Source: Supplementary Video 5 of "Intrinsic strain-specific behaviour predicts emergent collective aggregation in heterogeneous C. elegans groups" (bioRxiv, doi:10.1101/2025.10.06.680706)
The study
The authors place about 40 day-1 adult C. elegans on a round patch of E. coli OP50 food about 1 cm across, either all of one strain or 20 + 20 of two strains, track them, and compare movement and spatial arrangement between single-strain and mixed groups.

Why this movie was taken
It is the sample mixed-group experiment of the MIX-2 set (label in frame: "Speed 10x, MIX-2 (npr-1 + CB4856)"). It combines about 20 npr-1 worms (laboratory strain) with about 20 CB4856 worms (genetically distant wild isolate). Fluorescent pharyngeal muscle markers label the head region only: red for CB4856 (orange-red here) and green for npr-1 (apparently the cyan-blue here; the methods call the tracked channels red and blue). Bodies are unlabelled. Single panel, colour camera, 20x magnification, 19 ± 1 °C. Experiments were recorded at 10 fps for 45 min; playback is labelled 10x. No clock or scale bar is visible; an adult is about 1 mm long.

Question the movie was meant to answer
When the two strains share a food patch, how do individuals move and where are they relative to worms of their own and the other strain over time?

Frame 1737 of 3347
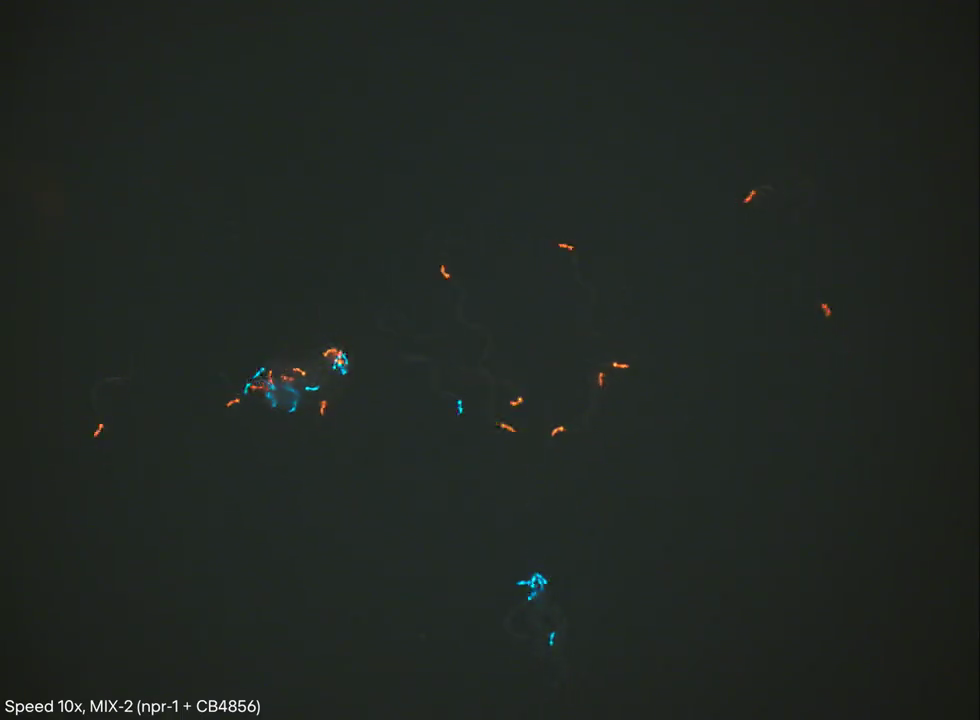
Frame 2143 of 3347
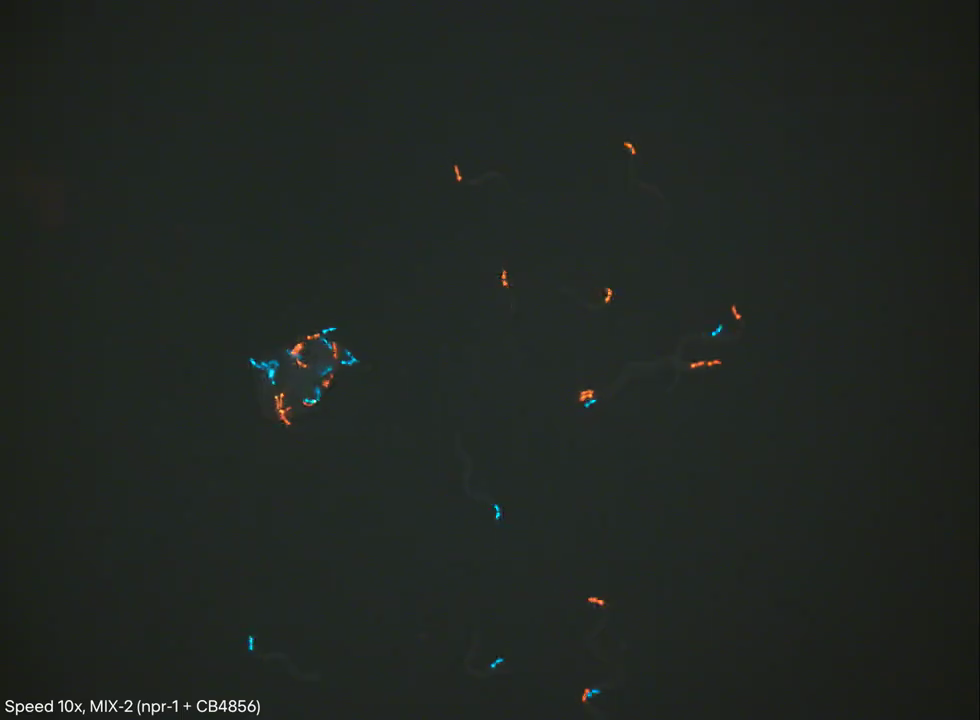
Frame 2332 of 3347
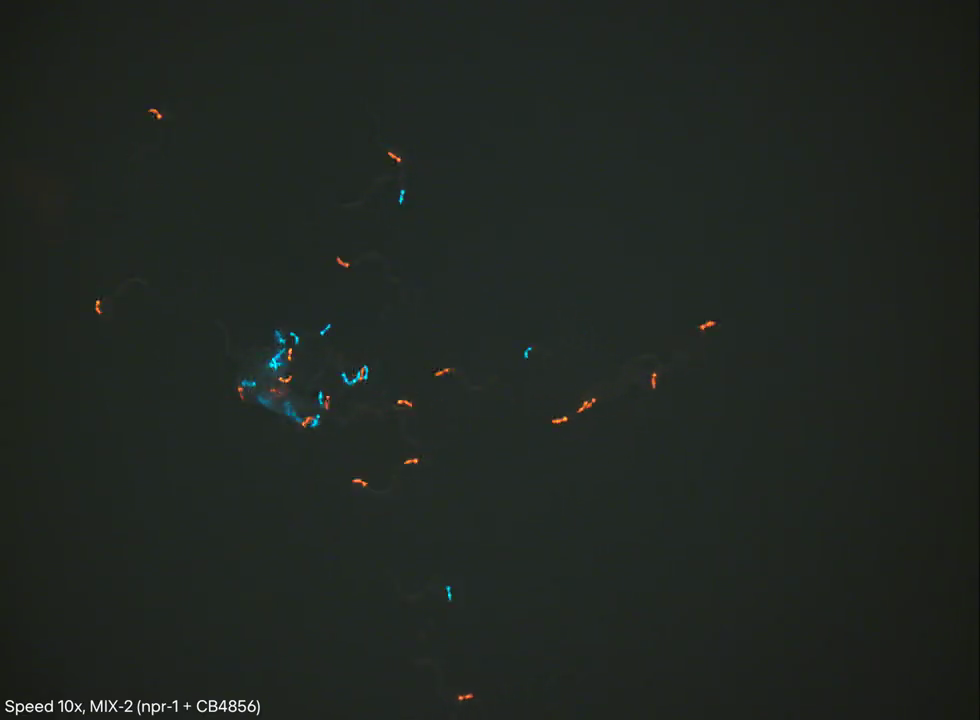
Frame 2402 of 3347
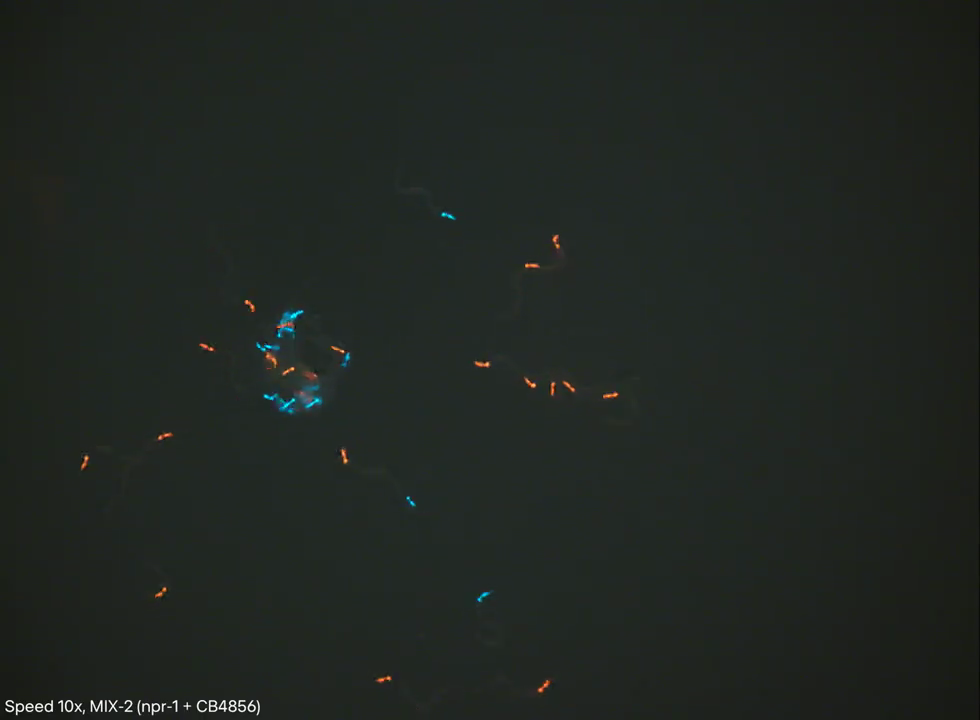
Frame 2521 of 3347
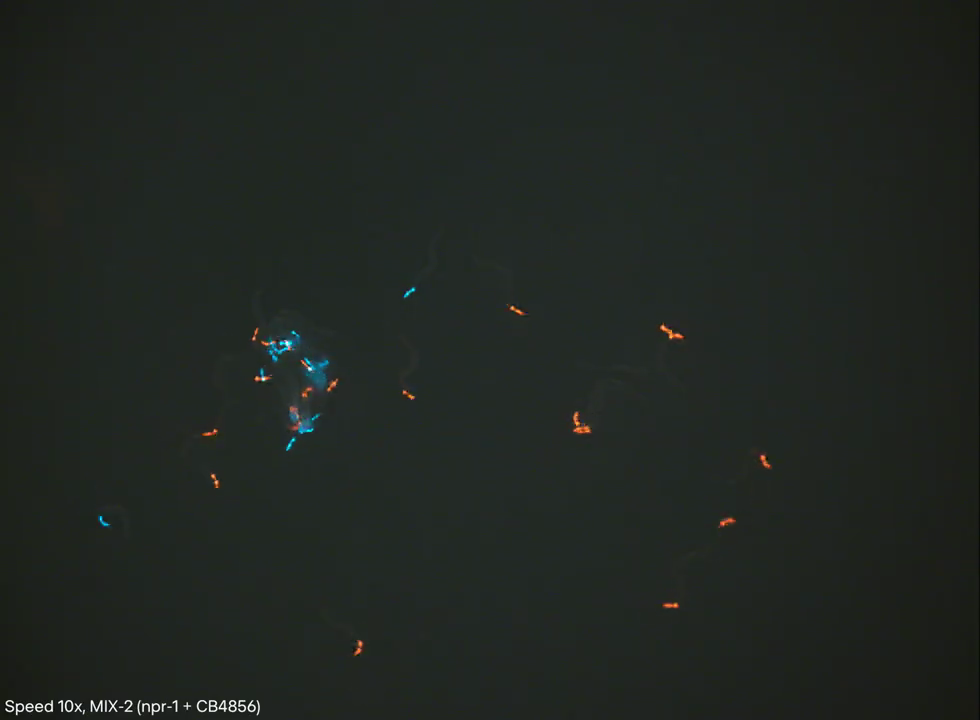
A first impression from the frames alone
Shared crowd becomes an npr-1 reservoir while CB4856 becomes the roaming fraction. Seen: both strains share the early clusters, and the crowd still holds many CB4856 heads at 1626-2143. Later CB4856 heads dominate outside, while nearly all npr-1 heads lie in or beside the crowd (2391, 2927, 3319). CB4856 is still present inside at 3347. Late visible CB4856 heads add up to about the 20 animals loaded, so few can be hidden in the crowd. Inference: two aggregating strains partly sort through unequal exit or turn-back rates without excluding each other. Known: both have low NPR-1 activity but differ at other loci such as glb-5.

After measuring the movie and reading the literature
Hawaiian worms roam while npr-1 worms stay clumped
In one movie of two clumping worm strains sharing food, npr-1 worms mostly stayed in a crowd while most wild Hawaiian worms ended up roaming outside it, a difference the source paper already plots as a time average over seven trials.

What is not tested. Only one mixed npr-1 + CB4856 experiment was filmed, the label colours were never swapped in the text read, and replicate tracks were not available here. The cause of what follows is therefore inference.

What is seen. Two strains of worm that both clump on food share one patch. At first they are equally scattered: about 10 heads of each lie outside any cluster in frames 1-300. By 900-1530 it is 5.4 CB4856 against 1.3 npr-1, and by 2700-3347 it is 12.5 against 1.9, with CB4856 ahead in 108 of 108 sampled frames of this single trial. CB4856 heads remain in the crowd. Late head totals, about 21 and 20, match the number loaded, so few CB4856 are buried. The first reader's observation holds, though the bias begins earlier than frame 1530 and does not grow steadily.

How. CB4856 leaves the crowd more often per worm inside in 8 of 8 time blocks and re-enters less often per worm outside in 6 of 8. Late in the movie the exit ratio is 6 to 14 under six settings; in mid-movie one setting gives equal exits. Worms can swap identity in the tracking, so direction counts more than size.

Is it intrinsic to the strains? Probably, but the two single-strain movies give mixed support. Late in those, CB4856 again exits about twice as fast in 6 of 6 settings, but it also returns faster in 6 of 6, unlike in the mix, and earlier bins conflict. Counting undetected worms, the fractions outside alone are nearly equal, 0.28 and 0.26. The stronger support lies outside the movies: seven mixed replicates plotted by the authors, one run of their identity-blind simulation, 0.40 against 0.56, and a separate study that ranks CB4856 between N2 and npr-1. A change caused by mixing, or by the marker, is less likely but not excluded.

What the paper says. It states that CB4856 aggregates less, that npr-1 are more likely to be near npr-1, and that hybrid aggregates form. Supplementary Fig. 2b plots about 0.36 of CB4856 and 0.72 of npr-1 in clusters in the mix; Supplementary Fig. 3d shows that the model matches the overlap. It does not show the course over time or entry and exit by strain.

Verdict. Real, and in substance already plotted. Unequal exit is supported in this one movie; unequal return as a CB4856 trait is not. Whether mixing makes CB4856 drift away can be settled from the authors' seven trials.

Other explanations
1. Mixing itself changes CB4856, or a smaller number of CB4856 per plate does. For: CB4856 clusters less late in the mix than alone in one movie each (0.32 vs 0.69); its late re-entry is low in the mix and high alone; plotted F_Het median about 0.36 vs F_Hom about 0.49. Against: replicate ranges overlap, and one mixed replicate (about 0.67) exceeds every homogeneous one; speed-density curves are similar by neighbour identity; average CB4856 cluster size is a little larger in the mix; model overlap matches experiment. About 15%.
2. Marker or introgression effect. For: red always marks the less-clustered strain (N2, CB4856), no swap is reported, and the CB4856 line carries introgressed aceIs1. Against: another study using segmented blobs ranks CB4856 below npr-1; I did not check which CB4856 line it used, nor whether it comes from the same laboratory. About 5%.
3. Buried CB4856 heads. Against: about 21 are visible late. Under 3%.
4. Chance in one trial. The bias has the plotted direction of 7 trials, but chance can explain the late drift.
5. Food depletion or fading of handling effects for the time trend: not excluded.

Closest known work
Nearest: the source preprint 10.1101/2025.10.06.680706 (opened). Same experiment and same bias as a time average. Left as new: only the time course and the exit/entry counts, from one movie.
PMC12889462 (opened by keyword): single-strain 40-worm assays of N2, npr-1 and CB4856; CB4856 intermediate in aggregation magnitude and persistence. Same ranking; no mixed groups in the passages read.
PMC6522220 (opened by keyword): cluster-edge reversals, density-dependent speed and taxis in npr-1 aggregation. Same class of mechanism; npr-1 and N2 in the passages read.
PMC3527333 (opened by keyword): at least five loci affecting aggregation differ between N2 and CB4856. Background only.
PMC10721034 (search opening only, not opened): kin recognition and collective behaviour in Pristionchus; the source preprint says its distant strains form exclusive clusters, unlike here.

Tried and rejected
Start at frame 1530: rejected; bias clear from 900. Buried CB4856 late: rejected. Linking distance 30-45 px, crowd size and persistence rules: late direction in the mix unchanged. Same rules on single-strain movies: late exits CB4856 > npr-1 in 6 of 6, but late entries also CB4856 > npr-1 in 6 of 6, and earlier bins conflict; so the claim was narrowed to unequal exit, with return rate left open. Single-strain rates in a check also conflict: CB4856 exit 4.49 vs npr-1 4.85 at 1530-2400. Exit events checked by eye in a montage: only partly conclusive. Searches for other mixed-strain C. elegans aggregation experiments found none; open-access search only.

